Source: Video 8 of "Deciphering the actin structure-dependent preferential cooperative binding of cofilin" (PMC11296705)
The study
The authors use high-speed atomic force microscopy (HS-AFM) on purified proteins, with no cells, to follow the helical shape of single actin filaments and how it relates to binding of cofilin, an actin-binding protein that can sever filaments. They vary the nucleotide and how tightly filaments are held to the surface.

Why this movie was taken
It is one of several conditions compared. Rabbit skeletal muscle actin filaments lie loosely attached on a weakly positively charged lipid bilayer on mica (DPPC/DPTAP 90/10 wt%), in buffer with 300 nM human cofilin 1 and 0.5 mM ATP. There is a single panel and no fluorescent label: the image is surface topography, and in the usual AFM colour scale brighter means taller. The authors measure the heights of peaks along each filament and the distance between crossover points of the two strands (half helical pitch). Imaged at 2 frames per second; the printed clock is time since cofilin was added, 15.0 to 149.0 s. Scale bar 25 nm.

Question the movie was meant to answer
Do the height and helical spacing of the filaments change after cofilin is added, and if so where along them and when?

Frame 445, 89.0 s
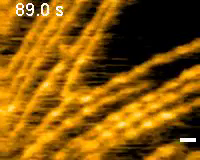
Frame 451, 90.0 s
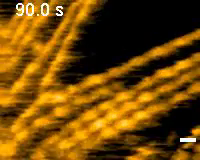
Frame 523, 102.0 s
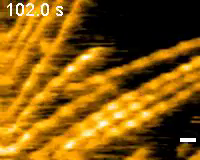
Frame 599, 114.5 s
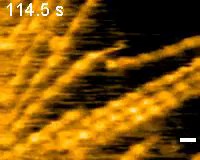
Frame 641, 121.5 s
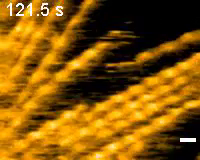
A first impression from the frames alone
Shortened twist appears ahead of full height at a growing cofilin cluster. The notes measured about 27-30 nm half helices next to the tall run while their crossovers were still lower (90-97 s, and again after about 103-110 s). The contact sheets show the tall run lengthening from 90 to 122 s. A fully decorated half helix should be both short and tall, so these may be bare or sparsely bound helices already overtwisted by the neighbouring cluster. A one-half-helix supertwist beside a cluster is known from other work. The possible addition here is two successive half helices shortening while both stay low, and the lag of several seconds. Crowding can lower apparent height, so the order is not proven.

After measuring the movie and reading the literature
Short twist precedes full height near cofilin cluster
On one actin filament beside a growing cofilin cluster, two neighbouring turns are already tightly wound while lower than the tallest run, but they had already risen above bare height, so they are probably cofilin-coated in part or in full, and the paper itself already reports tight winding ahead of full coating.

Cofilin makes actin filaments thicker and winds them about 25% tighter. The question was whether, on the middle filament of a three-filament bundle, two neighbouring half helices tighten while still bare. Cofilin itself is unlabelled and heights are display brightness, so occupancy cannot be tested here.

The pixels bear out the description, on one filament. The two half helices bordering the tall run measure 30.2±2.3 and 27.9±1.8 nm at 90-97 s (14 scans each); the next one out is normal at 34.7±2.6 nm. Their crossovers are lower than the tall run. One (x=23) reaches full height only at about 100-101.5 s, though its pitch also falls a little, 29.8 to 27.5 nm, at that moment, so the lag is not clean.

The proposed meaning is weaker. "Low" here is not bare. Between the far bare crossover and the tall run, 2 of 2 low crossovers stand at 0.65 and 0.53 of the rise, while the next one out stands at 0.07. Followed back across a scan jump at 90 s, which I bridged by matching heights, the outer one had already risen from bare at 67.5 s and held its middle level to about 125 s. On the top filament, shortened helices level off at the same brightness (L 170-180), and the paper marks what I read as those crossovers as cofilactin. So these helices are probably decorated already, in part or in full. Helices with two bare crossovers were short in only 2 of 85 measurements next to a raised crossover and 0 of 70 remote from one; these are repeated scans with fixed cut-offs, not independent helices.

Nor does pitch visibly lead the first height rise. Of six steps, none has a resolved lead: one has pitch already near 31.5 nm beforehand but overlapping timing, four agree within 1 s, and one, the reader's later episode, has height first by 3.5 s. One isolated filament in Video 6 does show short pitch before full height. I did not measure Videos 7, 9 or 10.

The paper already contains the finding. Figure 7B and Table 6 give lags of 0-5.5 s between shortening and a mature cluster. Figure 8B plots this very movie, including two adjacent half helices shortening at about 83-86 s before full height. Ngo 2015 reported the same order, a gradual height rise and a normal second neighbour, and could not place cluster ends within a half helix.

What is left is a lasting middle height at one crossover, which a resting cluster edge or crowding explains equally well. I score it low.

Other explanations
1) Two successive truly bare overtwisted half helices (the reader's main reading): about 0.1. For: short pitch below the tall run. Against: both crossovers are raised; helices with two bare crossovers were short in 2 of 85 measurements next to a raised crossover and 0 of 70 remote. Those counts use fixed luma cut-offs and repeated scans of a few helices, so they are not independent. A single short helix between a raised and a bare crossover does occur (30% of 445), the known one-half-helix effect; another 119 both-bare cases at profile edges (5% short) could not be assigned. 
2) Crowding, tip shape or feedback setting apparent height: about 0.3 as cause of the difference between the two raised levels, low as cause of the short pitch. For: filaments about 10 px apart; tall levels differ between neighbouring filaments (top about 175-180, middle about 210); 8-bit display. Against: x=23 rises while x=40 does not in the same scans; an isolated filament in Video 6 also rises in steps. 
3) Noise, drift or duplicates: below 0.03 for the short pitches at 90-97 s. Weak fits: three pitch change points are only 1.7, 2.2 and 2.6 residual SD.

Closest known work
PMC11296705 (opened): the source; same effect, same movie, lag table. Differs only in filament and time window. 
PMC4337605, Ngo 2015 (opened), nearest earlier paper: P2-P3 shortened to ~27 nm before P2 rose, and P1-P2 shortened at 30-40 s before P1 rose at ~60 s; P3 rose gradually. First pointed-end neighbour 28.8±4.5 nm, second neighbour normal 36.5±4.1 nm. Same order and several-second lag. Differs: only the first bare neighbour is short; cluster ends could not be placed within a half helix. 
PMC7961102 and PMC7246755 appeared in searches and were not opened. 
Left as new: nothing established; only an unexplained lasting middle height at one crossover.

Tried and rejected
Summed RGB as height: replaced by luma because it changes slope where red saturates. Cross-correlation across the 89-90 s jump slipped one half helix. Scans after 125.5 s excluded, registration falls. Bottom filament before 90 s excluded, partly missing. Rule that pitch leads the first height rise: rejected, 0 of 6 resolved leads, one reversed. The pooled "62% of 658 short between two intermediate crossovers" was dropped as evidence for partial decoration: the fixed L 155-190 class also takes in tall-run crossovers before 90 s (L 172-195) and the top filament's plateau.

